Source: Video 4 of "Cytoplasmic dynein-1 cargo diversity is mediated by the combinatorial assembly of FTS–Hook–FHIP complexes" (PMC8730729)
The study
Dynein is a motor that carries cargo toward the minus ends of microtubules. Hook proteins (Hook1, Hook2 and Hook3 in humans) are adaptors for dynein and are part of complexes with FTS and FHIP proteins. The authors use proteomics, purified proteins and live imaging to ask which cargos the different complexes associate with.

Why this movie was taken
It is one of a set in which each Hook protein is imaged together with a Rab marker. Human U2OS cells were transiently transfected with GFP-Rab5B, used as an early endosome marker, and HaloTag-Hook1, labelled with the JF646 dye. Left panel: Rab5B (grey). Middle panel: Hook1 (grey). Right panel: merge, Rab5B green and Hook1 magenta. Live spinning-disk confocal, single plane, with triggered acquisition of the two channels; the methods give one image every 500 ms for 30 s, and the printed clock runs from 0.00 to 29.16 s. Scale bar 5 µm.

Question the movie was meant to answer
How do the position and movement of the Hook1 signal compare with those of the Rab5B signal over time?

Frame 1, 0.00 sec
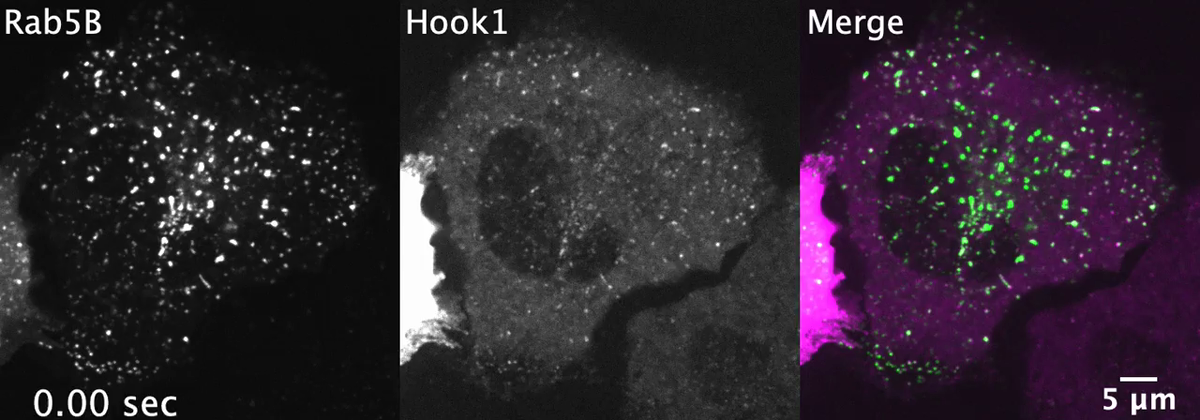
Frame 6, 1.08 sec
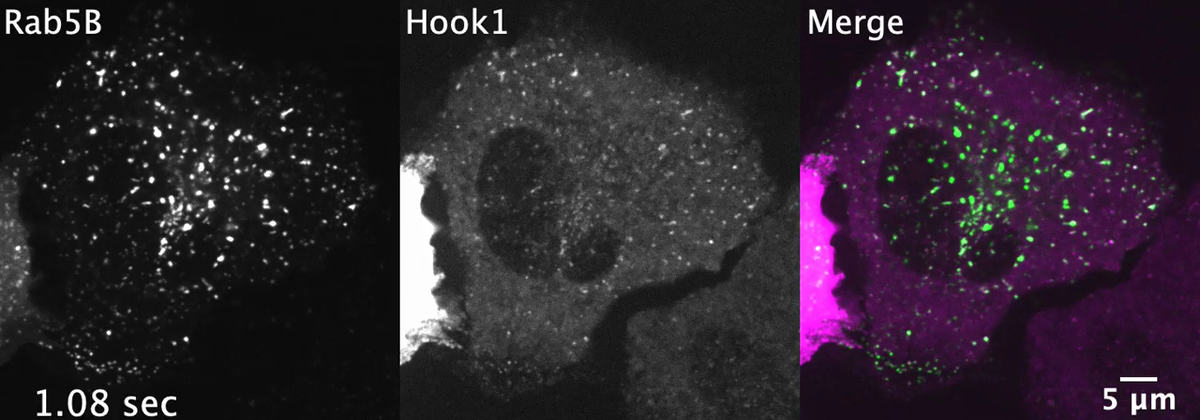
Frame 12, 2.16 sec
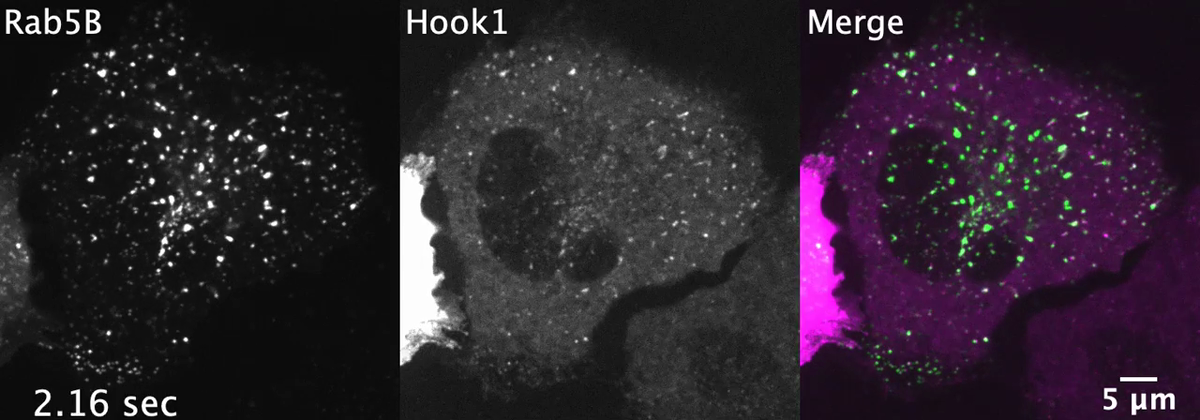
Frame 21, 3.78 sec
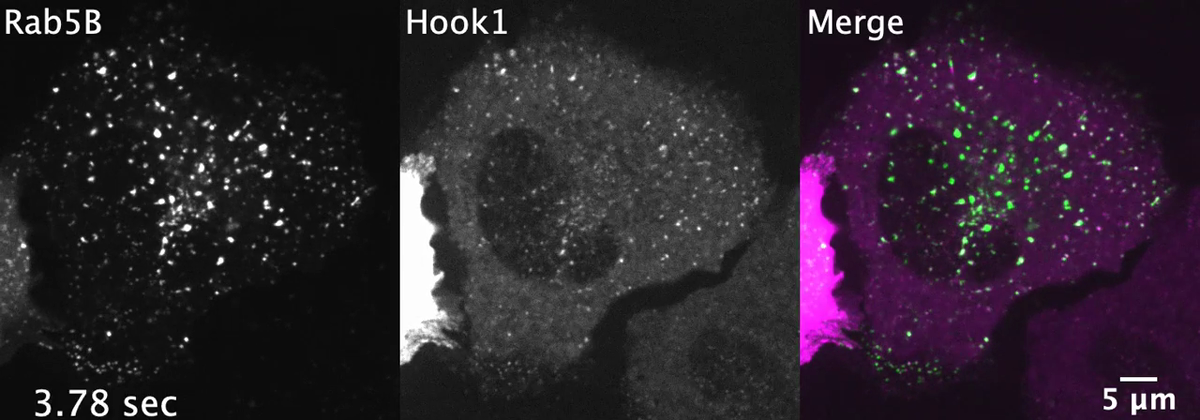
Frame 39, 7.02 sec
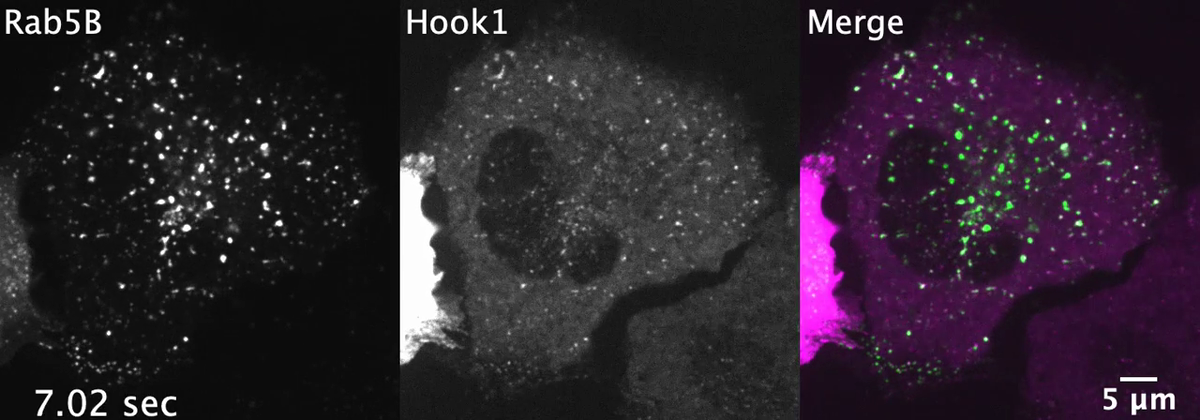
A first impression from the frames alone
Large juxtanuclear Rab5B endosomes stay Hook1-poor throughout while similar-sized peripheral ones carry Hook1. Seen: in the merge the juxtanuclear bodies stay Rab5B-dominated from start to end while most large outer ones are double-positive. Size alone does not explain this. Inference: Hook1 may be released on arrival, lost with maturation, or replaced by another adaptor. Because most of the large ones are also parked, Hook1 loss could be a cause or a result of arrest. Higher GFP signal near the nucleus could also make the merge look Rab5B-only.

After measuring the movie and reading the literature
Endosomes beside the nucleus lack adaptor Hook1
In the one cell filmed, endosomes in one patch beside the nucleus carry about a third as much of the dynein adaptor Hook1 as equally large and bright endosomes in the outer cytoplasm, whether they are parked or moving.

Hook1 helps couple dynein to early endosomes. The first reader saw large Rab5B bodies near the nucleus looking Hook1-poor and similar outer ones double-positive, and warned that bright GFP could fake this.

What could not be tested comes first: there is only one cell with Hook1 and Rab5B, one plane, no centrosome label and no maturation marker. Cause and generality are therefore untested.

The brightness worry fails. Measured in the grey panels above a local ring, at matched size and Rab5B, Hook1 rises about twofold from the inner to the outer cytoplasm (161 tracks, ratio 1.9, CI 1.5-2.5; partial rho with distance 0.50 after brightness, size and haze). It is stable for 29 s and absent at shifted positions.

The place is narrower than claimed. The deficit sits in one patch of perinuclear cytoplasm above the estimated centre. There 21 of 35 tracks are Hook1-poor, against 2 of 22 equally central tracks below it and 9 of 78 outer ones. At matched mid size the site medians are 9, 24 and 30 (33, 39 and 124 sites). The tight cluster in the nuclear notch is intermediate. This split was made after looking at the data.

Motility does not explain it. My first reading was that parked central endosomes lose Hook1 and mobile ones keep it. Splitting by side removed that: in the patch parked and mobile tracks are equal (12.6 and 12.0; 26 and 9 tracks). Of 17 inward-moving tracks Hook1 fell in 10 and rose in 7, so release on arrival is not seen, though 29 s is short.

An optical cause is not excluded. Sharpness, haze and the median of Hook1 spots off Rab5 are alike in all zones, but the brightest off-Rab5 spots are dimmer in the patch (99th percentile 25 vs 34-36). I give this 30%.

Companion movies are single, different cells. FHIP1B shows no gradient (130 tracks) and Hook2 is not on Rab5B endosomes at any distance; Hook3 is inconclusive (71 tracks, p=0.06) and its innermost bin is low too. Specificity to Hook1 is not established.

The paper reports colocalisation and suggests Hook1 and Hook3 subpopulations. Fig 5E shows this cell with the pattern visible but not remarked on. The nearest opened paper, PMC7737607, finds that silencing HOOK1 or HOOK3 gathers early endosomes near the nucleus. What is left is a real regional difference in one cell, worth a z-stack in more cells but no more yet.

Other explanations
1) Merge/GFP brightness artefact: rejected, about 3% (matched Rab5B and unsaturated objects).
2) Height, chromatic or thickness effect on far-red in that zone: about 30%. Against: sharpness tertiles keep the gap (10.9/31.4, 12.6/31.0, 15.0/28.9) and equal off-Rab5 medians; for: lower bright tail, one-sided zone, single plane. Needs a z-stack.
3) Arrest or parking causes or follows Hook1 loss: my first reading, withdrawn. Within the upper zone parked 12.6 (26 tracks) and mobile 12.0 (9) are equal (CI -8.6 to 7.6); lower 29.1 (5) and 32.2 (17) (CI -6.5 to 10). The pooled inner contrast was a position confound. Outer mobile 35.0 vs parked 28.6 is marginal (CI 0.1-14.5 at one cut-off; includes 0 at the other two). Few mobile upper tracks, so a small effect is not excluded.
4) Release on arrival: about 15%. Of 17 tracks moving >1.5 um inward Hook1 fell in 10 and rose in 7 (median -3.9; H/R fell in 11 of 17): no clear trend, and 29 s is short.
5) Maturation or a separate early-endosome population: about 35%; no stage marker.
6) Replacement by another adaptor: about 10%; Hook3 and FHIP1B were seen only in other cells.

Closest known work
Nearest opened: PMC7737607 (passages): HOOK1 works with dynein and HOOK3 with KIFC1; silencing HOOK1, or HOOK3, concentrates EEA1 endosomes near the nucleus; silencing both rescues. Same: Hook level and early-endosome position. Differs: knockdown in endothelial cells, no Hook1 level per endosome in the passages read. PMC8730729 (opened): Hook1 on Rab5B endosomes and a proposed Hook1/Hook3 split, without position. PMC3167862 (opened, passages): GFP-Rab5 endosome motility classes in HeLaM; no Hook hit. Olenick 2019 (Hook1 on a Rab5 subpopulation): not found in the search, known only through the source paper. PMC5469940 (abstract only): peripheral APPL1/RAB5 endosomes mature when displaced to the perinuclear space. What is left as new: a per-endosome, regional difference in Hook1 in one cell.

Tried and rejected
Withdrawn: the claim in my first version that parked central endosomes lack Hook1 while mobile central ones keep it. Pooled inner data suggested it (25.6 vs 15.6), but splitting by side removed it. Site-level persistence in the upper zone still leans that way (H/R 0.12 persistent, 36 sites; 0.20 transient, 27 sites; IQRs overlap), while the lower zone shows none (0.31, 0.33). The upper/lower split was chosen after seeing a check, so it is post hoc. Also against: Hook3 is not clean: its size-matched 0-4 um bin is low too (H/R 0.30, n=29 detections, vs 0.61 at 4-8 um), with only 2 tracks there, so Hook1 specificity is not established. Rejected as causes: saturation, brightness, haze, lateral misregistration, bleaching, chance overlap. Limits: display gamma unknown, merged objects in the cluster, estimated centre, a check failed on an import.

